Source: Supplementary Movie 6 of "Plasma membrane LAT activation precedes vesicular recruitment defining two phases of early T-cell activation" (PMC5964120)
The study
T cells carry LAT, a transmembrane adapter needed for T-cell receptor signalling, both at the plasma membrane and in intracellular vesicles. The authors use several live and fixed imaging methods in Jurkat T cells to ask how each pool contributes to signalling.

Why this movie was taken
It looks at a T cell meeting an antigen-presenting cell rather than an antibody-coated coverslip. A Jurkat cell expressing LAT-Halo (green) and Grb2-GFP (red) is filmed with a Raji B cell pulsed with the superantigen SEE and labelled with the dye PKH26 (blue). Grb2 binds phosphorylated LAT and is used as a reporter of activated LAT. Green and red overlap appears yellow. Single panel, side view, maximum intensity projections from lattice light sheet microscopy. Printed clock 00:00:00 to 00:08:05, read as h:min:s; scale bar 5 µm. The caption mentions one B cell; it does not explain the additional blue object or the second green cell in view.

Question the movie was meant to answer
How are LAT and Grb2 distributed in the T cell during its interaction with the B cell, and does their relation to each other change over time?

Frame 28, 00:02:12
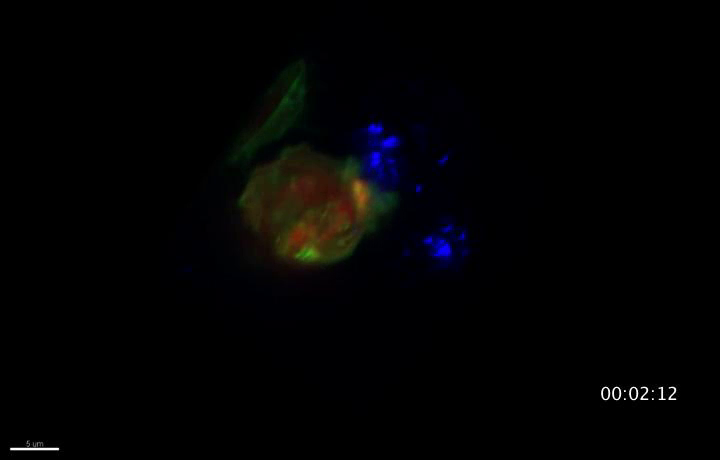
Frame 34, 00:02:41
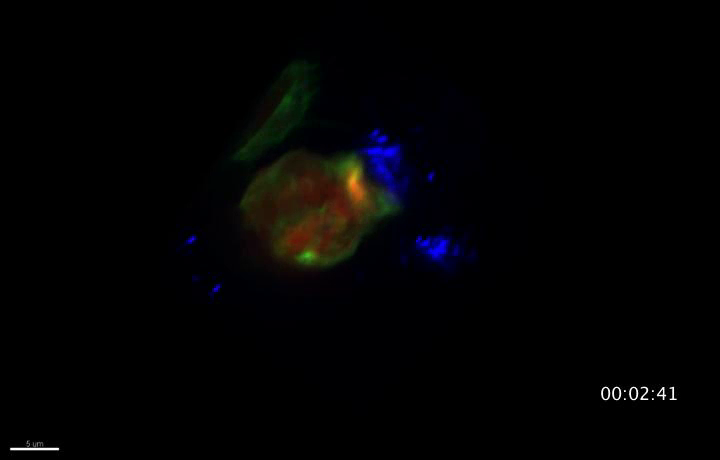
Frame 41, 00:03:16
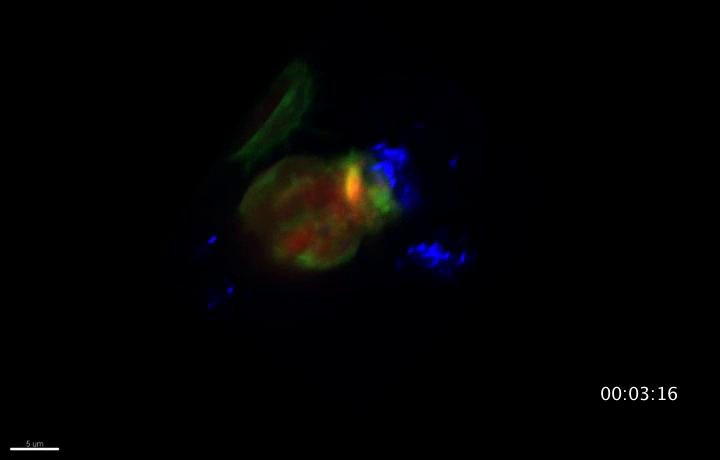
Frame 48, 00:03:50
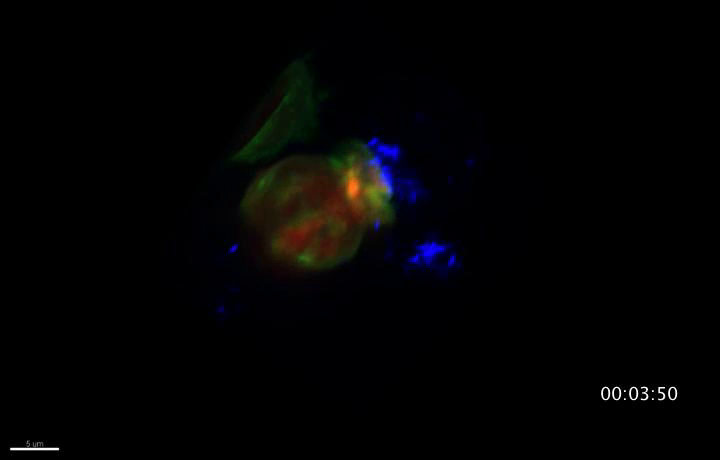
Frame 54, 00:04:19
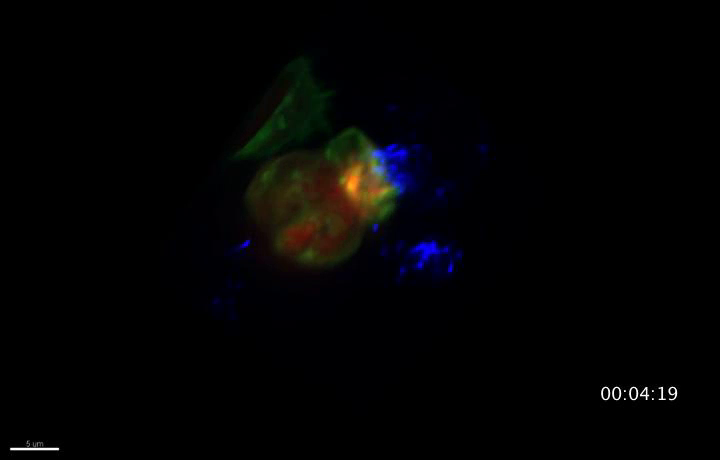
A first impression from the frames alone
The brightest LAT store dims abruptly in the middle of the signalling build-up. Seen: the far-side LAT spot is stable for over 2 min, then becomes clearly weaker between about 00:02:41 and 00:03:16, while LAT in the cluster and the lobe beside it increases. The notes report steady LAT in the neighbouring cell, which argues against bleaching. A LAT strand stands in the interior at about 00:02:51 but stops short of the cluster. Inference: vesicular LAT may disperse in a delayed second phase after surface LAT has been activated; a fold unfolding or rotation of the cell would also dim it.

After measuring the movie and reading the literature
A bright LAT patch fades in place
In one T cell, a bright patch of the signalling protein LAT away from the B-cell contact lost about half its brightness in roughly 45 seconds, but most other lasting LAT patches in the same cell faded as quickly at other times, and nothing shows that the lost LAT went to the contact.

The first reader saw the brightest LAT patch away from the B-cell contact fade midway through the signalling build-up and suggested a vesicular store dispersing in a delayed second phase. The fading is real, in one patch of one cell. The test of the suggestion, a marker or 3D sums, cannot be made from this movie.

The patch sits on the lower cell edge, about 110 degrees from the contact. Its peak was 136-183 until frame 34 (2:41), then fell to 88 by frame 43, and its background-corrected signal roughly halved. The neighbouring cell kept its LAT and the outline held still, so bleaching, rescaling and gross movement do not explain it.

The event is not unusual for this cell. A masked scan that does find this spot shows 6 of 8 lasting patch tracks dropping by at least 40% in 45 s; leaving out the two tracks of the spot itself, 4 of 6 others do so, three of them earlier. Total LAT in the body box had already fallen by about a third.

Did its LAT go to the contact? One measurement favours it: over frames 31-48 patch and contact move oppositely (r = -0.90) and reach half-level within one image. Two opposite trends do this without transfer, and the step-to-step correlation is only -0.44 over 10 steps. Over the longer series no lag correlates, and the contact was rising while the patch was still rising. The contact gained several times what the patch lost, and no LAT mass is seen crossing the cell, though dim vesicles would be missed. A thin strand at frames 36-38 stops short of the contact.

I favour, by inference, ordinary turnover or flattening of a LAT-rich edge structure, at about 0.45. Against it, no flattening is visible in the outline and the adjacent rim does not brighten. Vesicle dispersal remains a serious rival. Missing Grb2 does not choose between them, and the brief widening of the patch does not either, since it was as wide before.

None of the three other movies opened gives a clear repeat. In Movie 7, 7 of 12 tracks drop too, at varied times, and far-side signal goes up and down. Movies 3 and 4 could not test it.

The paper cites Movie 6 only for Grb2 colocalisation; Fig. 3, Fig. 8 and Supplementary Fig. 2 do not show the fading. Two-phase recruitment is its own model, and rear retraction with two-wave delivery is known in killer T cells.

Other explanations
1. Dispersal of a vesicular store, destination unknown (about 0.25, excluding rival 2). For: LAT has a known intracellular pool; Grb2 is not enriched on the spot; a strand appears beside it at frames 36-38. Against: no marker; its half-maximum area is 75 px at frame 33 and 163 at 38, but was already 164-168 at frames 25-28, so widening is no evidence; in Movie 7 LAT-bright patches are only partly VAMP7-positive.

2. Delivery to the contact in a delayed second phase (about 0.12). For: over frames 31-48 spot and contact LAT are strongly opposed (r = -0.90; Grb2 -0.92; step-to-step -0.44, 10 steps) and reach half-level within one image. Two opposite trends give such a level correlation without transfer, and 10 steps are few. Against: the contact was already rising at frames 30-34 (148k to 178k) while the spot also rose (15.8k to 19.7k), and over frames 1-66 step changes show no correlation at any lag (absolute r at most 0.17). The contact gained about 60-80k while the spot lost about 11k, though projections are not conserved sums. The kymograph shows no LAT ridge crossing; it would miss dim vesicles.

3. Depth, blur or imaged-volume edge (about 0.15). Rotation alone hardly changes a maximum projection. Outline and Grb2 pattern stay put. Raw 3D data needed.

4. Bleaching or display scaling (about 0.03): the neighbour is steady and contact LAT rises.

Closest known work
Nearest: PMC5964120 (source, opened): surface LAT first, vesicular LAT later. It follows VAMP7 arrival, not loss of a LAT patch elsewhere. Left as new: only the timing of one unidentified patch in one cell.
PMC4448150 (passages opened): in killer T cells CD3-zeta prefers the uropod cortex in 83% of migrating cells, the uropod gradually retracts after contact, and receptor reaches the synapse in two waves. Precedent for both explanations; different protein and cell.
PMC7916135 (passages opened): endocytosed LAT is recruited to SEE-Raji synapses with dynamics like total LAT; fixed conjugates and TIRF, no departure followed in one cell.
PMC6599081 (passages opened): GMAP210 directs LAT vesicles to the synapse; fixed conjugates and TIRF.
PMC6167458 (one passage opened): contact-surface flattening within minutes, not the distal surface.

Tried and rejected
Bleaching and scaling (neighbour steady). Gross movement. Moving LAT ridge from spot to contact: none in the kymograph. Whole-series cross-correlation: none, but the window-limited level correlation is -0.90, which goes against my reading. My first patch scan was contaminated by clock and scale-bar text and by the contact; it was replaced by a masked scan that finds the spot. My earlier claim that Movie 7 repeats the event is withdrawn: its far-side signal goes up and down. The brief widening of the spot is withdrawn as evidence for dispersal. Limits: the masked scan follows tracks in projection, can hand off between patches, and in the neighbouring cell gave 1 of 12 drops, many of those tracks being too dim to qualify.

